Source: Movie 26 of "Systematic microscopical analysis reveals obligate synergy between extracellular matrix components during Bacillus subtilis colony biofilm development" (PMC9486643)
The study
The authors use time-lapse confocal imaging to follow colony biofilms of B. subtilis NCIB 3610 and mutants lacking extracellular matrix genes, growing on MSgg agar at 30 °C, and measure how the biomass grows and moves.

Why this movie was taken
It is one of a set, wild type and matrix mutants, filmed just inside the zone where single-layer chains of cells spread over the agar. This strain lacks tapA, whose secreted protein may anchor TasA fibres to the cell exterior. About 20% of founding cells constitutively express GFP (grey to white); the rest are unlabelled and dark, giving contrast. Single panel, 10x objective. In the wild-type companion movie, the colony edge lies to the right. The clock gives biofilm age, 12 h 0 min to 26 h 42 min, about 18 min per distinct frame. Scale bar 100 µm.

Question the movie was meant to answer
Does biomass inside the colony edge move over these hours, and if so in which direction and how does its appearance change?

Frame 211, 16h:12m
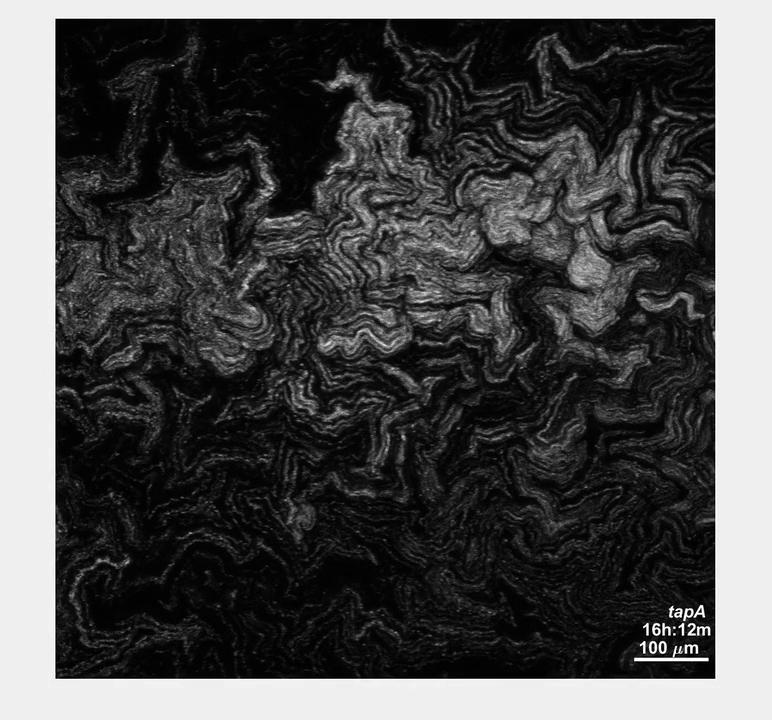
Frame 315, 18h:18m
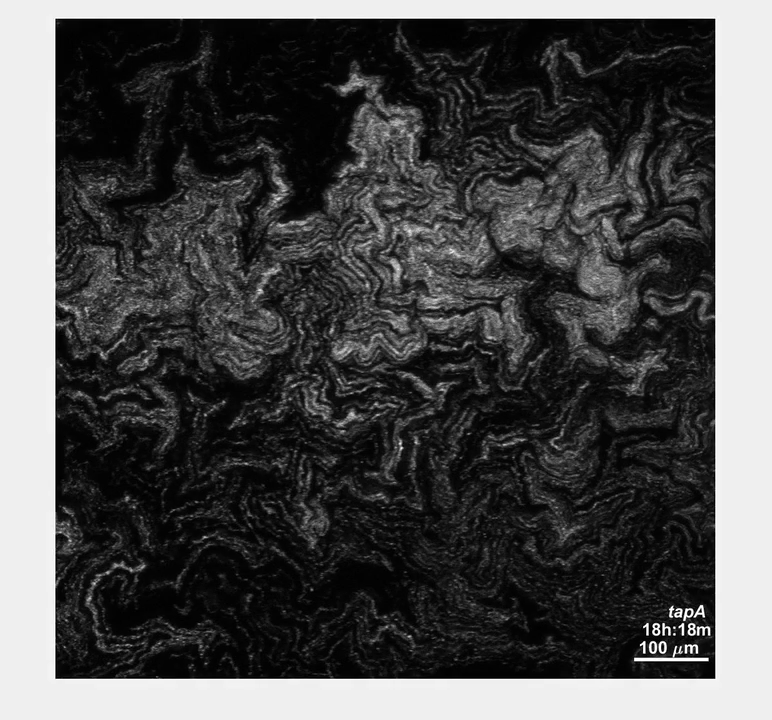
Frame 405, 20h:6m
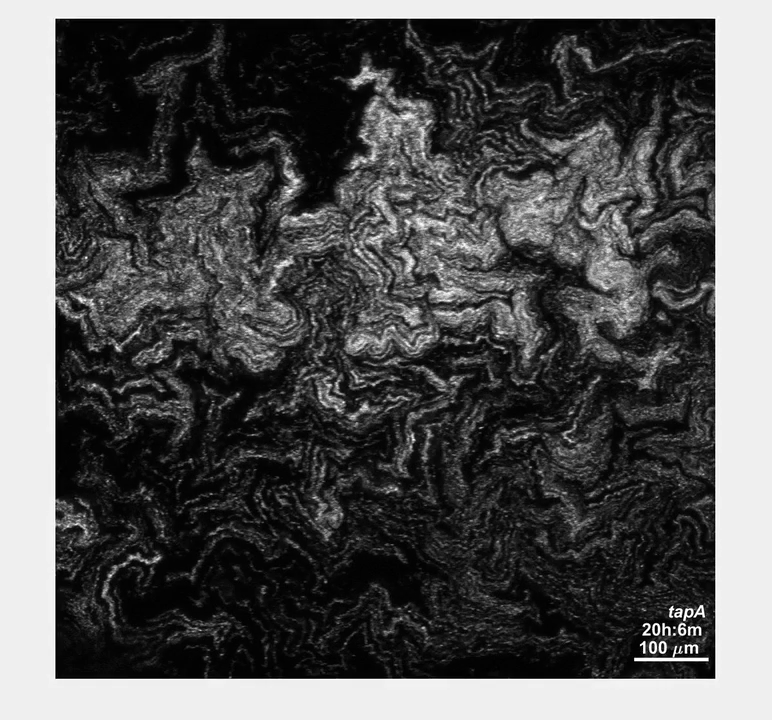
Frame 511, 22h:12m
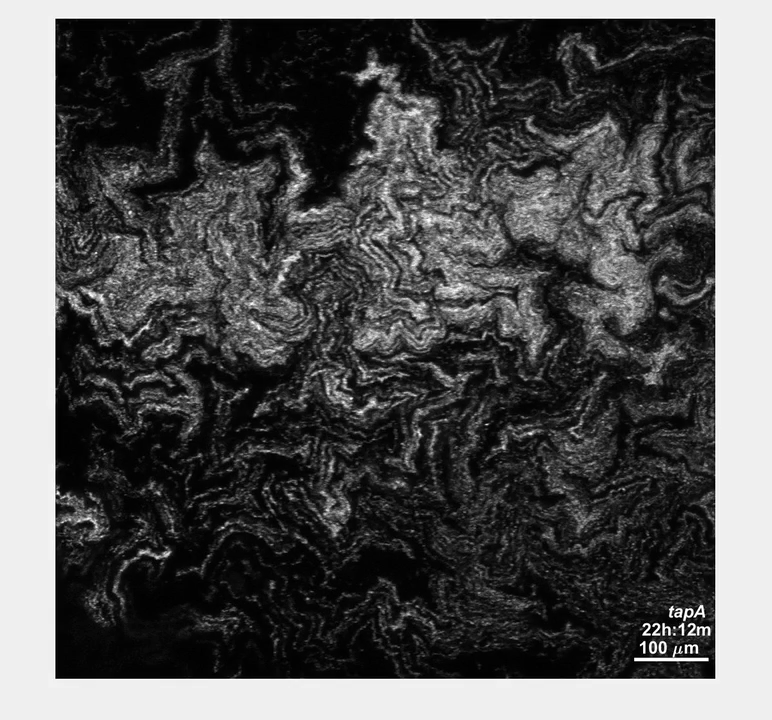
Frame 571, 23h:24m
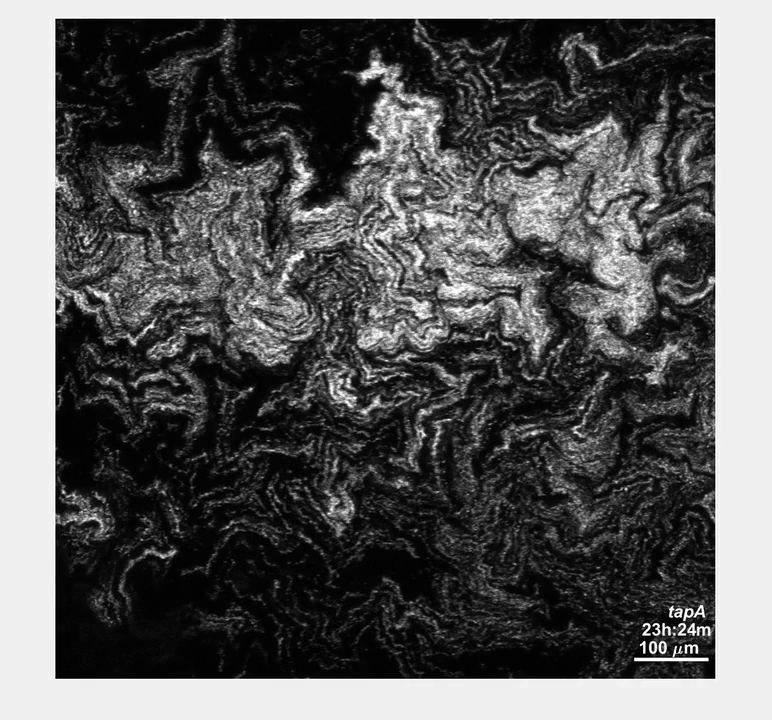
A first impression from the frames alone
Folding nearly stops while outward compression persists, suggesting that chains in the imaged layer have almost stopped elongating and are carried passively. Seen: chains buckle, tighten and override one another vigorously from 12 h to about 16 h, when outer bundles at first ran ahead of inner ones. From about 18-20 h the bends, pleats and neighbour relations stay nearly fixed for over 6 h, although inner biomass keeps gaining on outer biomass. Known: chains that cannot slide must add contour length when their cells elongate, and so must bend further, stack or move outward. Inference: even one further doubling of chain length should have rewritten the pattern, so in-plane elongation in this layer has probably fallen close to zero. The remaining push would come from biomass farther inside or from another layer. Strong buckling would then report local growth, and the later compression would report passive loading. Vertical growth outside the focal plane is the main alternative.

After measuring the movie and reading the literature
Chain lengthening stops inside-out behind the colony edge
In this mutant bacterial colony the visible chains of cells lengthen ever more slowly and stop doing so in the plane by about 18 hours, first on the presumed inner side, after which the fixed pattern is only squeezed slightly; whether the cells themselves stop growing was not tested.

Not tested here: whether cells stop growing, and what causes the late squeeze. No z-stack, growth reporter or division count was available for these frames, and the movie is a maximum projection, not a focal plane.

What is seen. The first reader's observation holds. Between 12 and 18 h local rearrangement of the chains falls about tenfold, then sits near 0.1 px per 18 min. The 18 h sheet maps onto that at 26.7 h with correlation 0.88.

The reader's proposed test was contour length. I projected displacement onto chain direction. Chains lengthen 3.8% per 18 min at 12 h, 0.9% at 15 h and nothing at about 17.5 h. Fine wrinkles add only 1-2% after 18 h, although less of the field is readable by then. Injected motion is recovered at about 90%; motionless pairs read about zero. At the wild-type edge the same measure gives about 10% per 10 min, a doubling of roughly 70 min, near the paper's single-cell value. The slightly negative late value is only partly explained by uniform compression, so I call it zero, not shortening.

Decay to zero is seen in 3 of 4 interior movies, one per strain: tapA, sipW and tasA. bslA slows but stays slightly positive and keeps moving. In tapA, the only movie so tested, left strips stop before right ones, as a front at about 3 µm/min. That is near but faster than the mean tapA edge rate of about 2.4. A peripheral growth band riding with the edge would leave this behind (inference).

Against cessation of growth: in chaining strain 168 the centre is stationary while GFP keeps rising, blamed on stress. Brightness rises here too, though GFP would also accumulate in cells that stopped diluting it. The late squeeze is a real gradient, about 40 µm on the left and 21 µm on the right in 6.6 h, but interior push, agar drying or creep and scan drift are not separated. It recurs at similar size only in sipW.

The 'one doubling' argument needs correcting: from 12 to 17.4 h resolved lengthening was only about 30%, so elongation was already slow.

The source paper reports no coordinated motion in mutants and peripheral growth, without measuring elongation. Peripheral growth is known. This is a quantified new case of a known kind; the deposited z-stacks could settle thickness, a growth reporter the arrest.

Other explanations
1. Jamming with growth continuing elsewhere (about 30%). For: in chaining strain 168 the centre becomes stationary while GFP indicates growth does not slow, attributed to stress (PMC6533293); brightness here rises about 1.5x from 19 to 25 h. Against: elongating visible chains should wrinkle finely, and waviness rises only 1-2%, in the coherent part of the field. GFP would also build up in cells that stop diluting it (inference), so brightness does not decide.
2. Vertical growth or verticalization hidden by projection (overlaps with 1, untested). For: transition to thicker tissue; area falls about 3-4% after 18 h. Against, weakly: tapA volume ratio 72/48 h about 1 (Fig 7C), at later times.
3. Late compression from agar drying, creep or scan-geometry drift (about 40%, compression only). For: smooth, along x, dv/dy near 0; Methods mention agar shrinkage, in another setup. Against one shared instrument error: weaker in tasA, opposite in bslA, no shared jitter, although sessions may differ.
4. Tracking blindness, blur or noise (about 5%): injected motion recovered, null near zero; loss of readable orientation keeps it from zero.
5. Agar-interface rather than air view: not excluded. mmc26 (bslA) reverses as the paper describes at the agar interface, and file order proved unreliable. This would also make bslA's difference partly one of view.

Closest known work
Nearest opened: PMC6533293 (passages): chaining B. subtilis 168 buckles, forms multilayers, and 'the central region becomes stationary' while GFP suggests growth does not slow. Same stationarity; other strain and temperature, and the opposite conclusion about growth.
PMC9486643 (opened; source): same movies and the peripheral-growth conclusion; no strain measurement.
PMC12919038 (opened, passages; preprint): growth kept to a narrow peripheral front, with a sporulation wave following the edge after a delay. Same front logic; reads gene expression, not chain motion.
PMC5296600 (opened, passages): swarm tips multiply and leave quiescent descendants. Same idea, different motility state.
PMC12106844 (not opened, abstract): E. coli expansion set by interior verticalization rather than radial nutrient gradients; supports rival 2.
PMC6613138 (not opened, abstract): pulcherrimin and arrest of biofilm expansion.
Left as new: a time course and, in one tapA movie, an inside-out order of along-chain strain.

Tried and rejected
Common stage jitter as source of late compression: no correlation across movies. Compression concentrated in folds: not seen in the map; the dark/bright comparison is mixed, dark areas shrinking faster until about 20 h. One instrument error of equal size everywhere: not seen. tapA edge control: mmc10 was the wrong movie, so WT edge was used. Fine spatial detail of late strain: unreliable (correlation 0.29), so only area averages are used. Absolute outward speed: no fixed landmark, so only gradients are used. Not run: front order in sipW and tasA, WT interior, z-stacks.

